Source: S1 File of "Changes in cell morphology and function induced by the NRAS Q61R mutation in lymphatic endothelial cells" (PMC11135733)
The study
The authors use lentivirus to express the NRAS Q61R mutation, found in patients with kaposiform lymphangiomatosis, in cultured human dermal lymphatic endothelial cells (HDLECs, from juvenile foreskin), and compare them with NRAS wild-type HDLECs in shape, behaviour, signalling and metabolism.

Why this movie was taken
It is the wild-type member of a pair of tube formation assay movies; the other shows the mutant cells. This one has wild-type cells only and, according to its caption, no drug is mentioned. Cells were plated on a thin layer of Geltrex gel at 10,000 per well of a 96-well plate, in EBM2 medium at 37°C. Images were taken automatically every 5 min; the assay lasted 20 h. It is a single panel with black side borders. The image is green throughout; the paper does not explain the tint, and it should not be read as a marker. No clock or scale bar is visible in the first and last frames, and the exact time span of the movie is not stated.

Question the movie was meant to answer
How do wild-type cells move and arrange themselves on the gel over time?

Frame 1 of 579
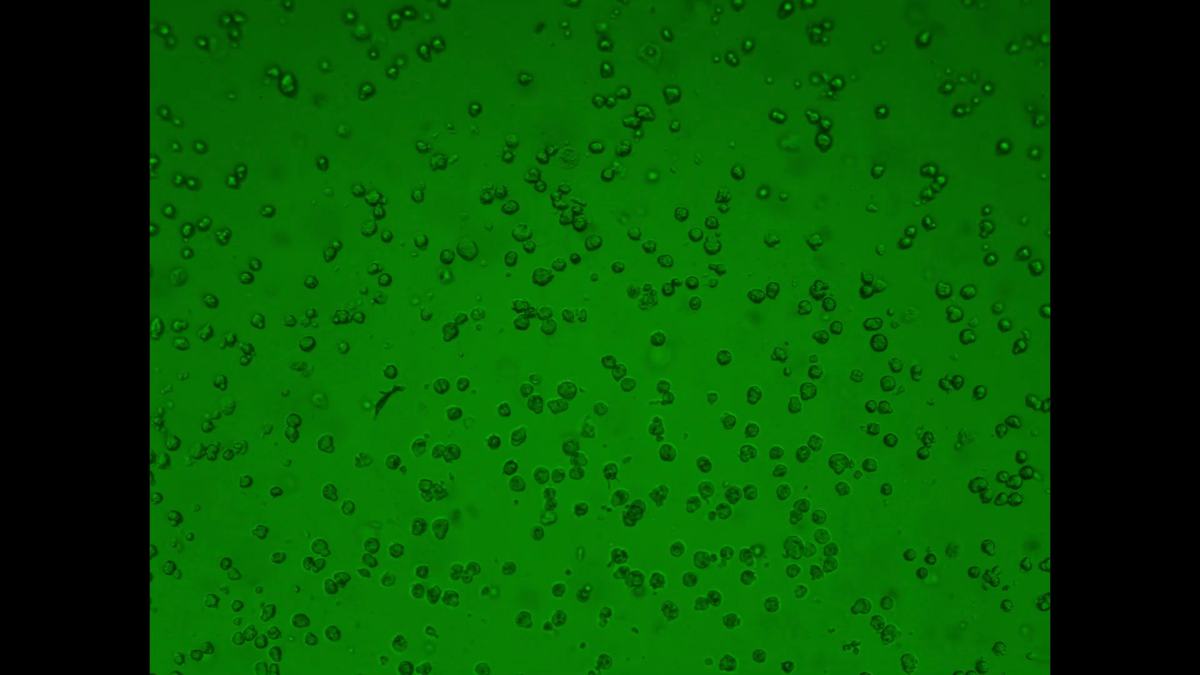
Human dermal lymphatic endothelial cells, which line the skin's lymphatic capillaries, have just been seeded on Geltrex, a laminin- and collagen IV-rich basement membrane extract. In other work on the similar gel Matrigel, blood endothelial cells build networks while actomyosin contraction draws in matrix (PMC6327038), and umbilical vein cells move together with the gel beneath them (PMC6834294). Tension transmitted through the matrix probably helps neighbours find one another, and VE-cadherin junctions then hold them in cords that outline open, mesh-like spaces. This assay tests that self-assembly without needing proliferation. Here the cells carry wild-type NRAS, so Ras–MAPK and PI3K signalling should still switch on and off with upstream receptors, giving the baseline for judging the Q61R mutant.

At this point most cells have reached the gel but barely engaged it, and several blurred or bright bodies out of the focal plane are probably still coming down. Nearly all are rounded, as expected after detachment from culture, when cortical tension dominates over adhesion. They lie scattered as singles, pairs and small clumps, with no cords or network. A few bear short projections or irregular, bumpy margins, which could be first protrusions, blebs or damage from handling; one still image cannot separate these. The small clumps may simply have landed together, so they are not yet evidence of active assembly.

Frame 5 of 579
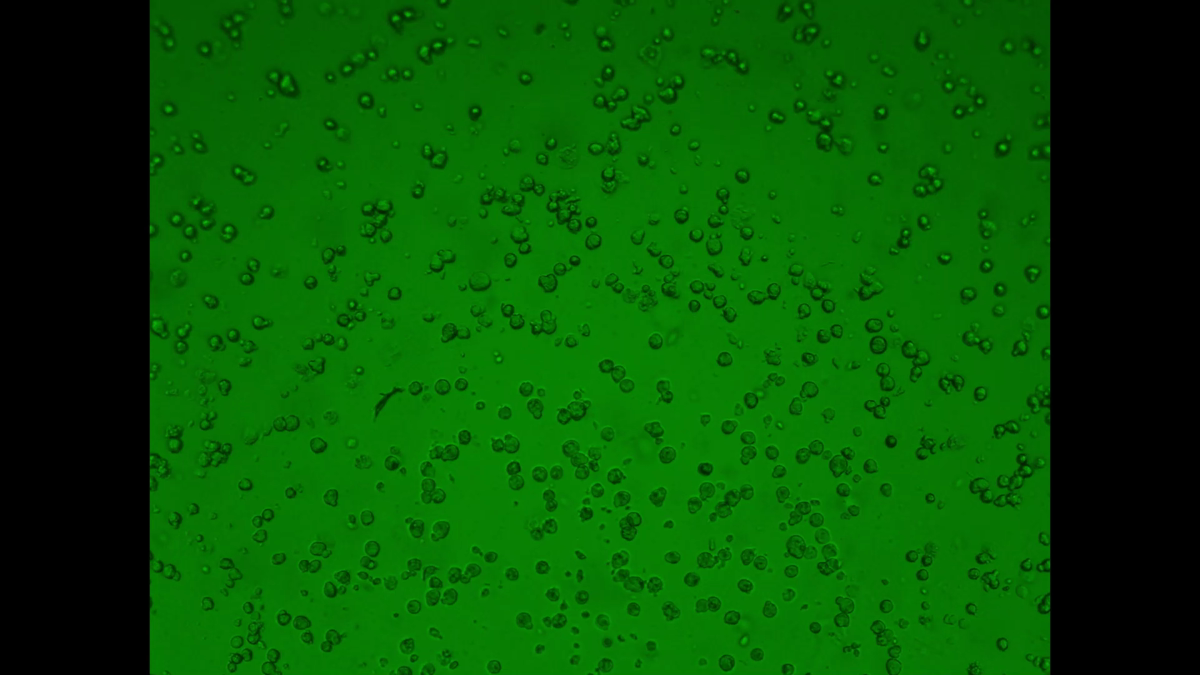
The lymphatic endothelial cells are still settling on the gel and shifting over it, and they are not yet building cords. They remain almost all rounded, yet many have changed position and neighbours, forming more pairs, short rows and small clumps. This interval holds only one new exposure, probably about 5 min after the first, so the order of these moves cannot be resolved. Displacement this widespread in a single step suggests that most cells are only weakly held, drifting or rolling before integrin contact with the laminin-rich gel can resist it.

Several blurred bodies have given way to sharper cells, and small particles in the focal plane have nearly doubled. Some may be debris that has sunk with the cells, and some may be blebs or pieces of damaged cells. The new contacts are probably mostly passive, though early adhesion between neighbours could stabilise them. No clear spreading or sustained protrusion accompanies the grouping, so active traction and cell-to-cell pulling are not yet evident.

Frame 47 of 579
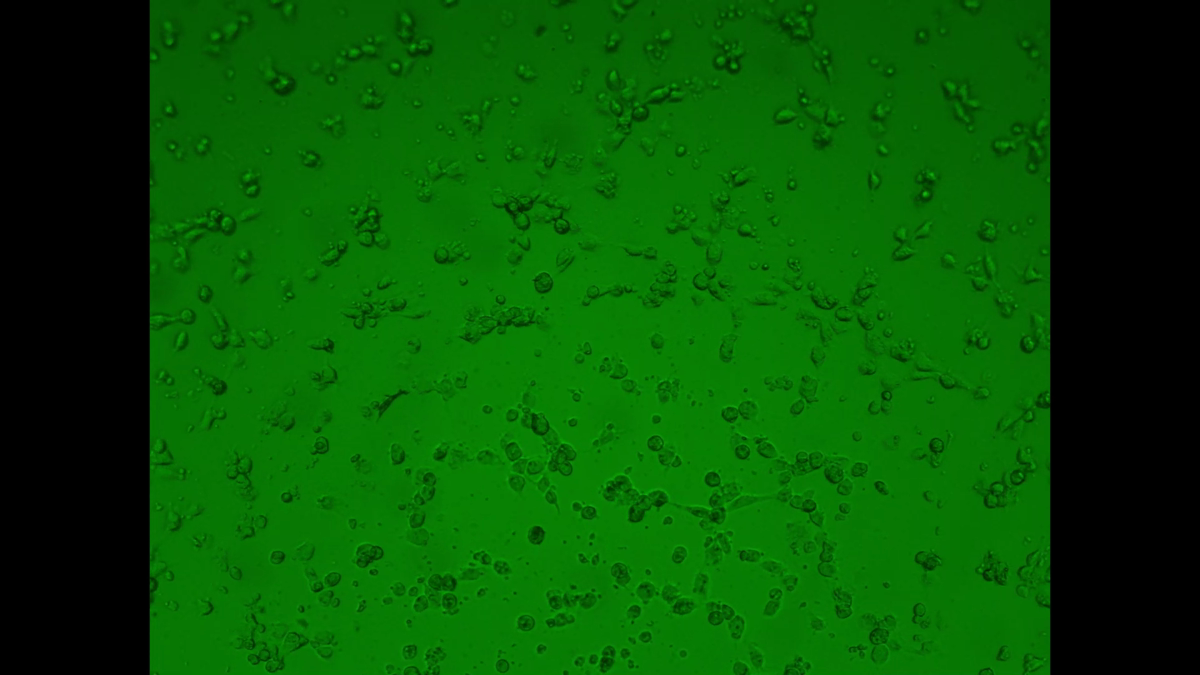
The lymphatic endothelial cells have switched from settling to active assembly, gripping the gel, polarising and starting to link up. Gathering comes first: scattered round cells close into rows and clumps while still mostly round. Spreading and tapered protrusions become common later, and by the end spindle-shaped cells reach between clusters as the first thin bridges.

One row near the centre shows the sequence. Separate cells draw into a chain, their outlines merge, both ends extend pointed processes, and the chain then shortens and thickens. This fits integrin-anchored, actin-driven extension followed by actomyosin contraction, with VE-cadherin probably holding neighbours together, though neither force nor junctions are visible here. Early clumps that probably formed passively thus seem to seed cords.

Cell-poor spaces are widening as cells gather, so loss of cells need not be invoked. Assembly is uneven: many cells remain round or knobbly, perhaps slow to adhere or damaged, and the short cords do not yet enclose a continuous mesh.

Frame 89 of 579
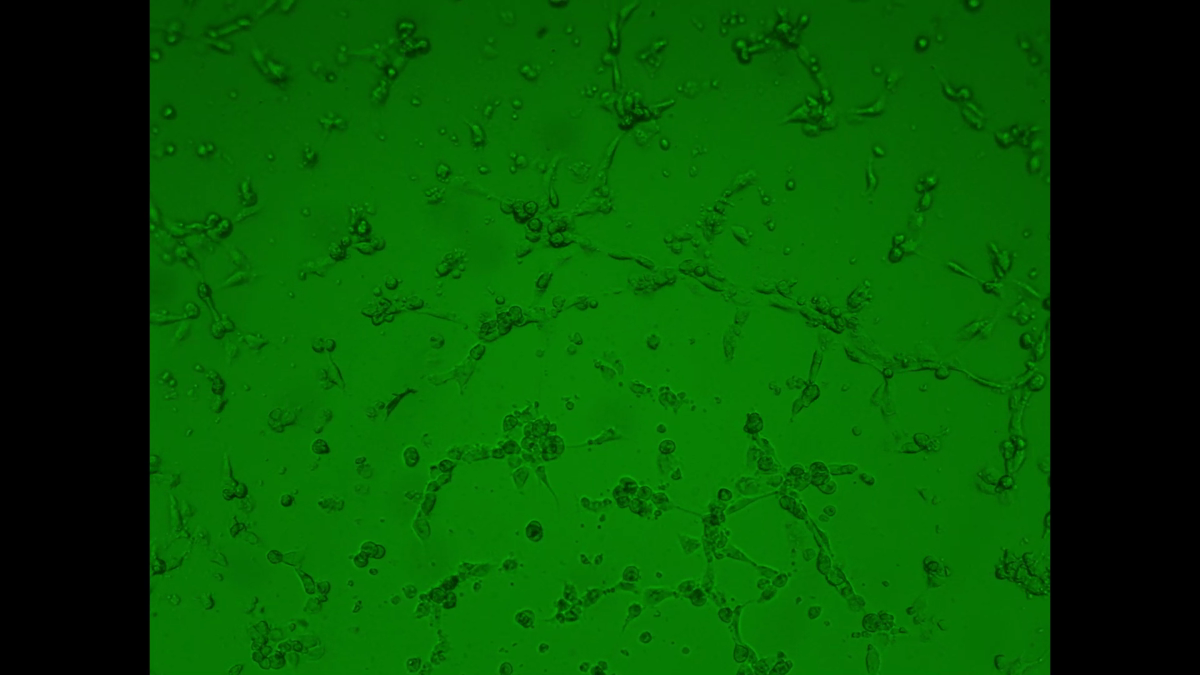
The lymphatic endothelial cells are now joining local clusters into long, branching cords, so assembly has moved from seeding to network building. In the lower network a forked chain forms within the first third of the interval, its cells reaching one another end to end. Around the mid-interval, elongated cells align and close gaps in a cord running from the large upper-central cluster toward one side of the field. Spindle cells then extend from that cluster toward the group above it.

Clusters tighten as the links between them lengthen. One bridge thins to a fine strand while its cluster compacts, suggesting actomyosin tension borne by gel anchorage and cell-cell adhesion. A small spread cell beside another cluster also keeps a drawn-out process toward it. An inert-looking fibre lying on the gel beside the cords slides about half a cell diameter toward them without changing shape, so the cells are probably dragging the gel itself. Matrix strain could thus help guide elongation, but direct contact or soluble cues could do the same.

One isolated round cell between two groups becomes spindle-shaped late, so at least some laggards were slow rather than damaged. Others stay round, and most meshes remain open.

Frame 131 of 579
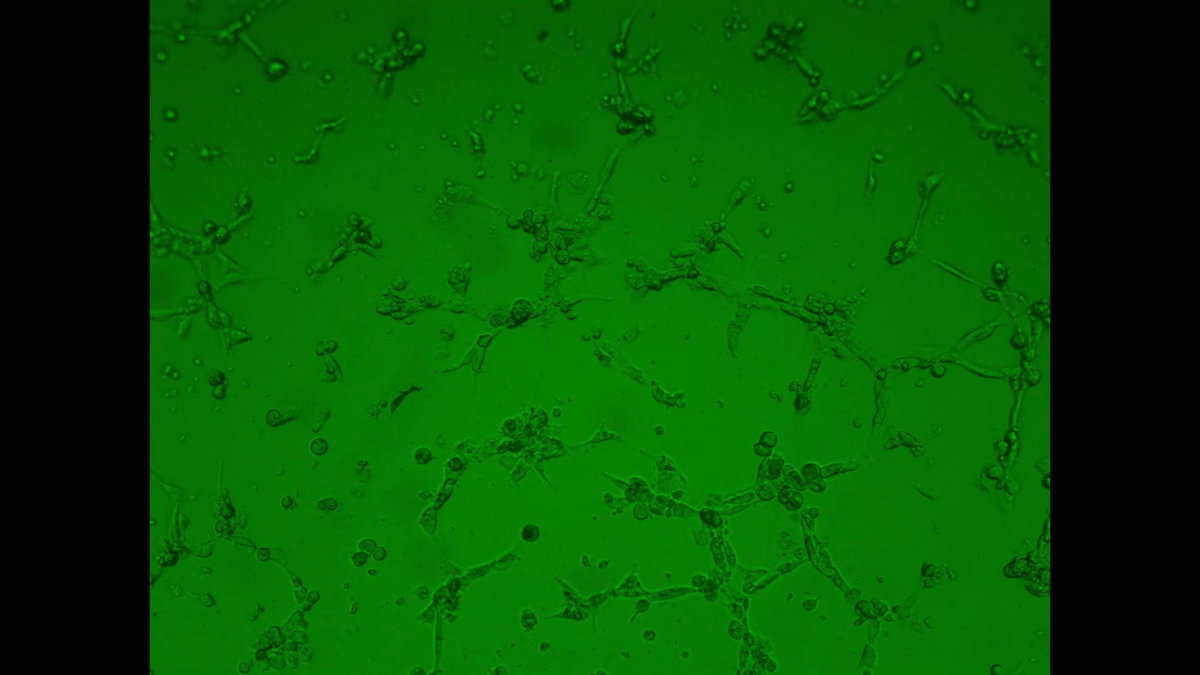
The lymphatic endothelial cells are remodelling the network as they build it, strengthening some links and losing others. The cord joining the upper-central cluster to the long lateral cord thins and parts in the first half of the interval, and its end cell withdraws within one 5-min step into a compacting group. This supports the idea that these bridges carry tension: contraction probably outpaced adhesion at a weak contact, although active retraction by the end cell would look similar. Before the gap opens, the once-round laggard, now a spindle, attaches at both ends and joins the upper-central cluster to the group below. A recruited single cell thus gives the cluster a new partner.

In the lower network, the fine strand noted earlier shortens and thickens as its cluster is drawn into the neighbouring junction. The thin span between this junction and the adjacent cord, already present, is filled by aligned cells, and a lower cross-link appears to close a small polygonal mesh. A slender bridge also reaches from a previously separate pair to the lateral cord. Still-isolated round cells contribute little, and most of the field remains unconnected.

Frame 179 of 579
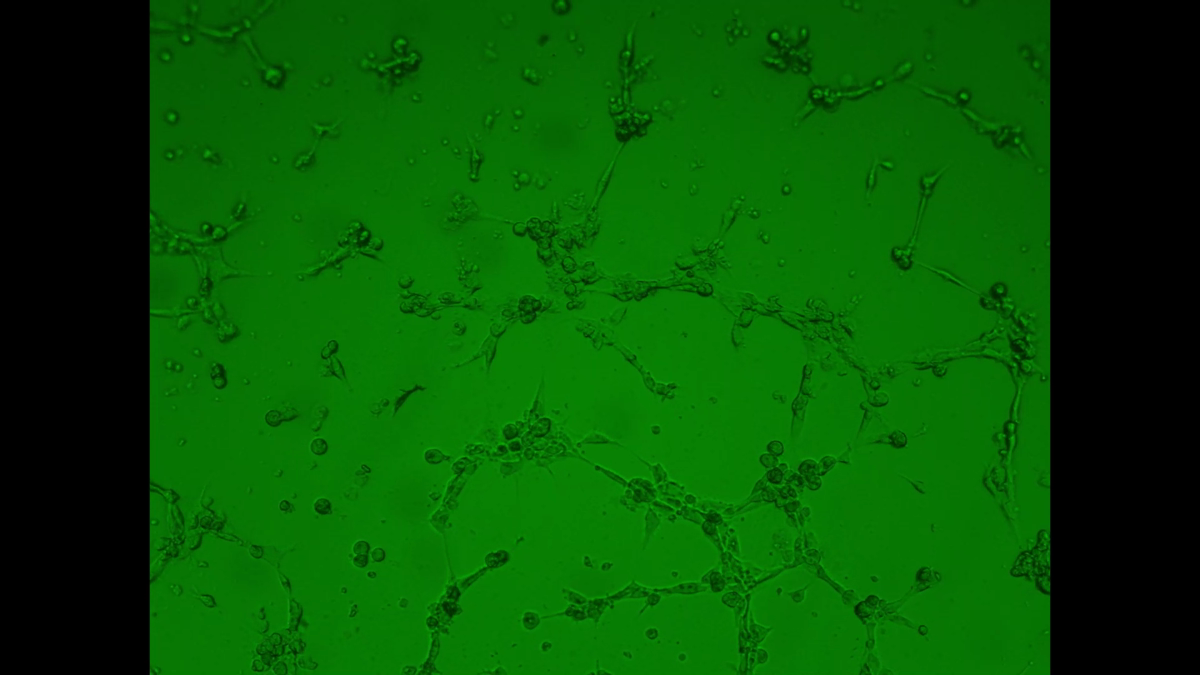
The lymphatic endothelial cells are knitting separate cords into a larger network, with contraction tidying it behind them. In the upper half, elongated cells re-span the gap left by the earlier break, so loss of a bridge is reversible. Lower down, the cord end facing the central cluster extends a pointed process that meets it by mid-interval and persists as a taut link. The cluster's other arm then gains a fine strand to the cord below, nearly enclosing a large open space.

Contraction also removes structure. Two converging branches beside the lateral cord draw together into one, eliminating a small mesh, probably by zippering adhesion under tension. A lower cord touches a round cell, which becomes two-lobed, and its tip then shortens, carrying the attached bodies inward. Isolated cells can therefore be recruited late; the two lobes could mean division, a second cell or shape change. Many outlying cells remain unincorporated.

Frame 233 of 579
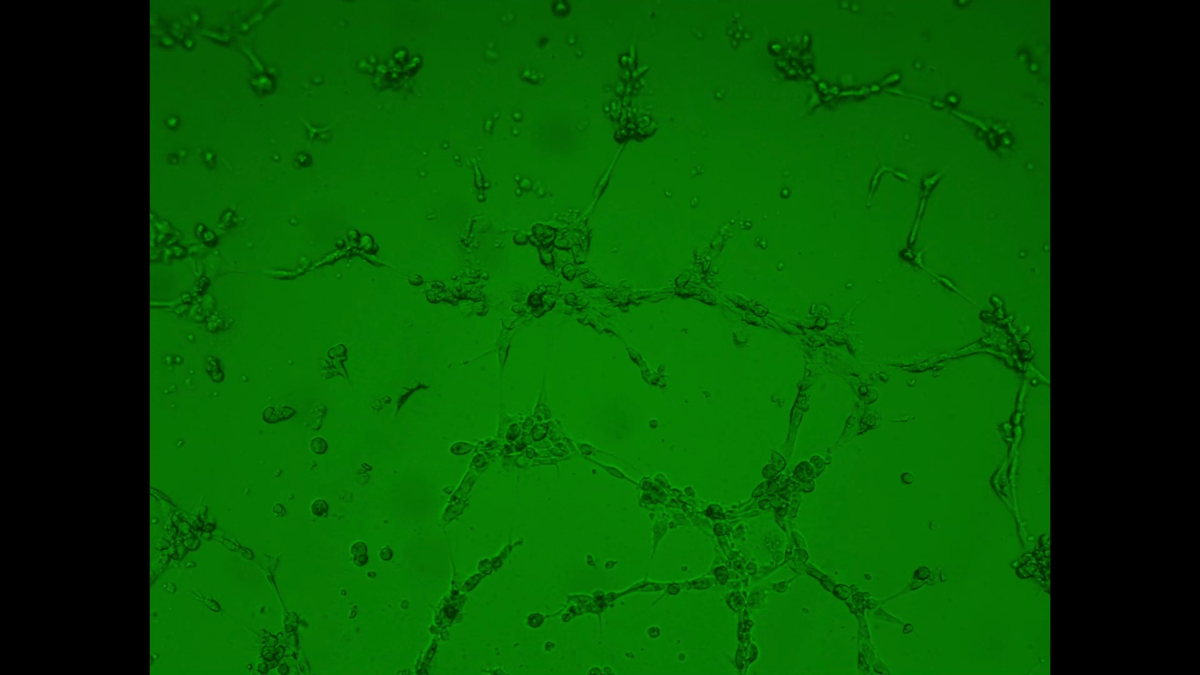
The lymphatic endothelial cells are shifting from local linking to large-scale connection, trading weak links for better-supported ones. Beneath the upper cord, a spindle cell points its process downward to the lower central cluster along a very fine strand that becomes clearer through the interval, starting to join two previously separate cord systems. Nearby, a free chain is drawn up until its near end merges with the upper cord. Farther along, elongated cells complete a bridge down to the lower cluster, and a neighbouring outlier is pulled in beside it, outlining a narrow mesh. Peripheral groups also link up by slender, end-to-end bridges.

The strand that had nearly enclosed the space below the central cluster is lost in the second half of the interval. The cord beneath it had already sent out a pointed process in a new direction, so the break ends a contact without stopping exploration. Thin, single-process links probably fail under contractile load unless more cells reinforce them. Many round outliers barely move, perhaps too weakly adherent or too distant to join.

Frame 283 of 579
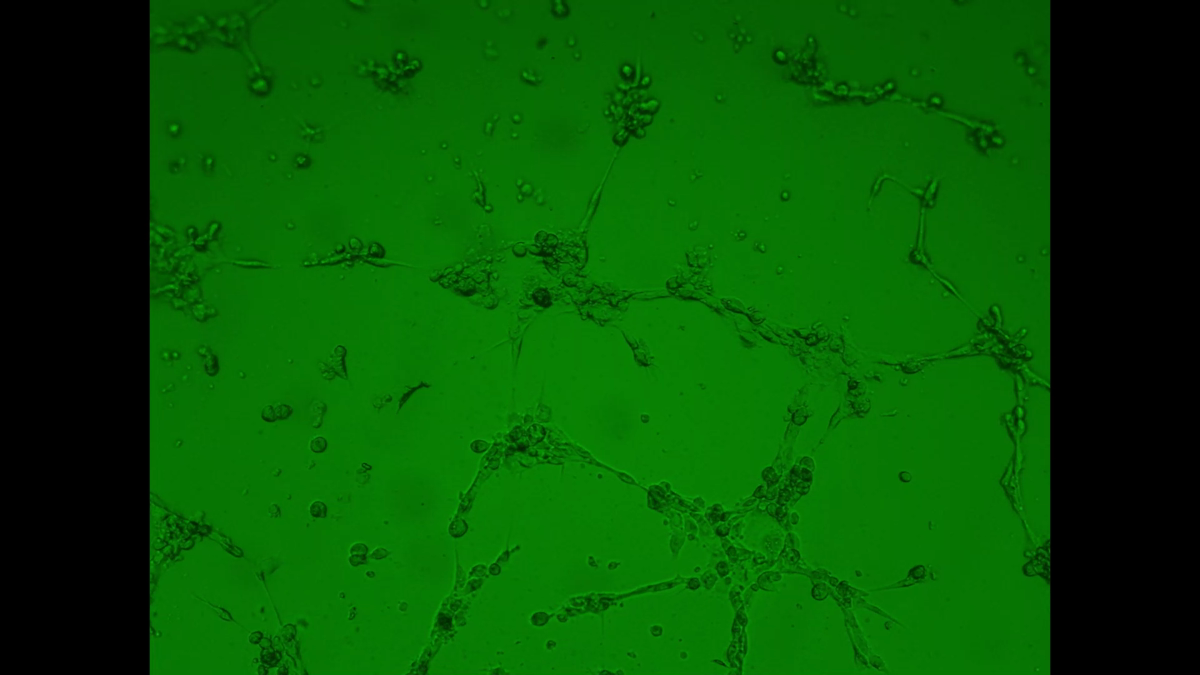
The lymphatic endothelial cells now mainly consolidate the network: the large framework holds while contraction compacts the nodes and tests the bridges. The group above the central hub draws into a tight, grape-like mass, and two groups at the lateral edge merge, yet the hub's slender tether persists. The fine strand joining the upper and lower cord systems also survives, so a thin link does not always fail quickly; anchorage and local load probably matter too.

The chain beside the merged group shows partner exchange. It first lengthens toward that group, then parts late, leaving one spindle cell on the group's side while the remaining chain stretches a fine process toward the hub. Opposing pulls could cause this, though active migration could too.

The lower cluster's arm now ends in a rounded cell, with a faint strand apparently bridging to the cord below, so the earlier lost contact may be re-forming. The unattached branch under the upper cord shortens slightly, and most round outliers remain inactive.

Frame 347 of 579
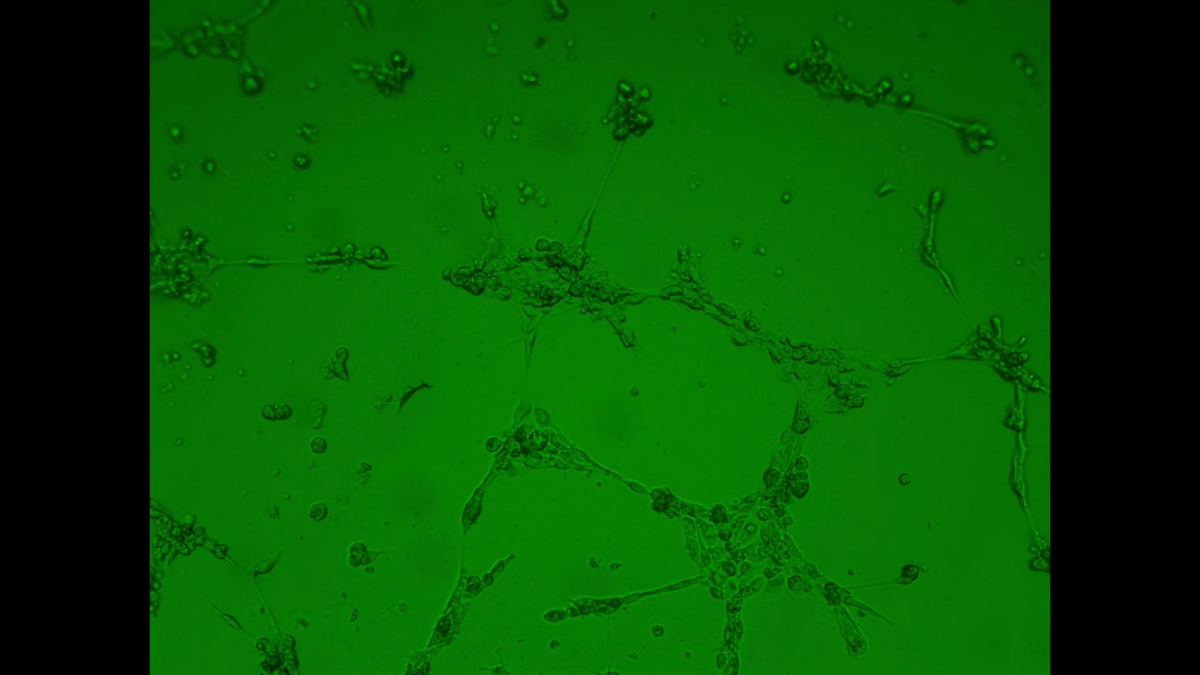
The lymphatic endothelial cells keep the main framework while erasing its smallest spaces, so the network is coarsening. At the central hub, two neighbouring masses draw into one compact, elongated node, and the spur beneath it shortens. Beside the lateral cord, the narrow mesh noted earlier closes as its side group is pulled into the junction, leaving one main bridge. In the lower junction, by contrast, rounded and flattened cells progressively fill a small opening, making a sheet-like patch. Crowding and inward migration probably contribute; I cannot identify division.

Tension and repair continue together. The lower arm's rounded end cell lengthens into a spindle, and its strand to the cord below becomes clearer, supporting the re-formed contact. The chain near the lateral edge rejoins the spindle cell it had left, while its process toward the hub still falls short. In another chain, the process holding the terminal cell stays intact for most of the interval and then thins late until it is barely visible, so that contact weakens and may part. A small outlier above the hub appears to gain a fine link to it.

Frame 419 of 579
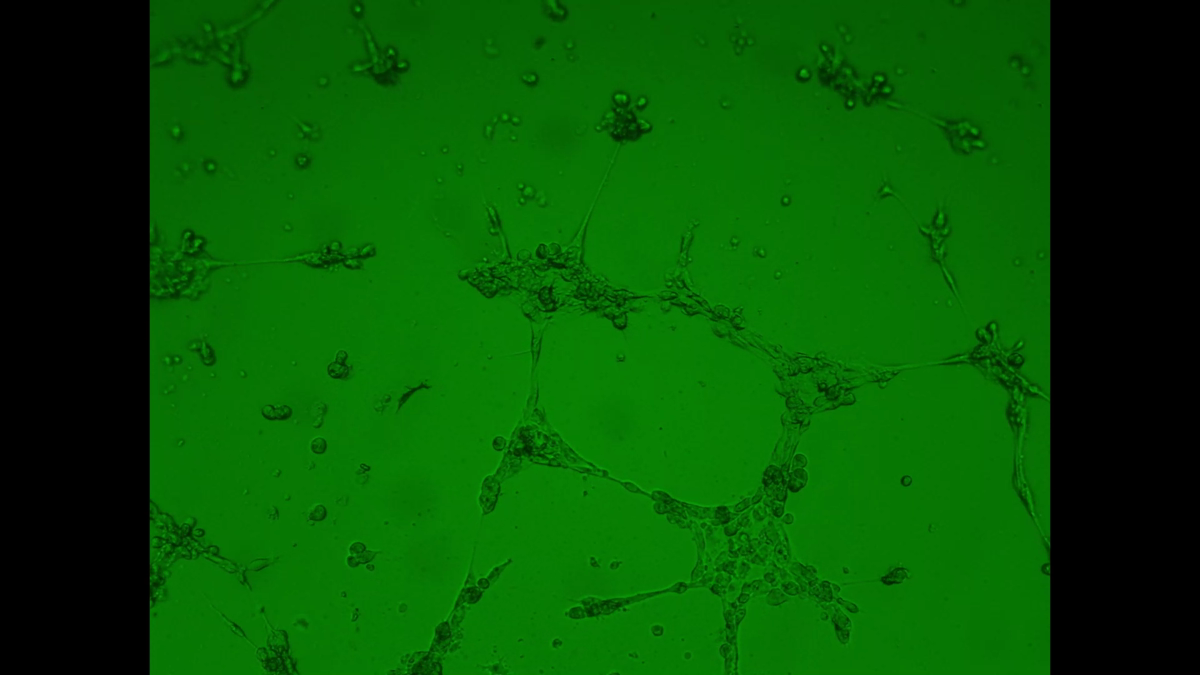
The lymphatic endothelial cells are keeping and reinforcing the large central mesh while side branches pull in or drop away. The hub's bridge to the cluster below changes from a fine process into a thicker, taut strand, so a loaded single-cell link can strengthen; added cell material is likely, though stiffening of the gel beneath could help. The hub's lower spur is absorbed, and the sheet-like patch draws in its forked arm and side chain. Its free edges curve inward between anchor points, as expected of a contractile sheet held at its corners.

The same tightening costs reach. The chain near the lateral edge loses its process toward the hub and compacts, while the hub's facing tip withdraws, widening their gap. The lower arm's end cell shortens and rises toward its cluster, leaving only a faint strand to the cord below.

Exploration continues: the outlier above the hub now has a clear link, the upper cord's stub becomes a slender protrusion, and an upper cluster connects to a neighbour late on.

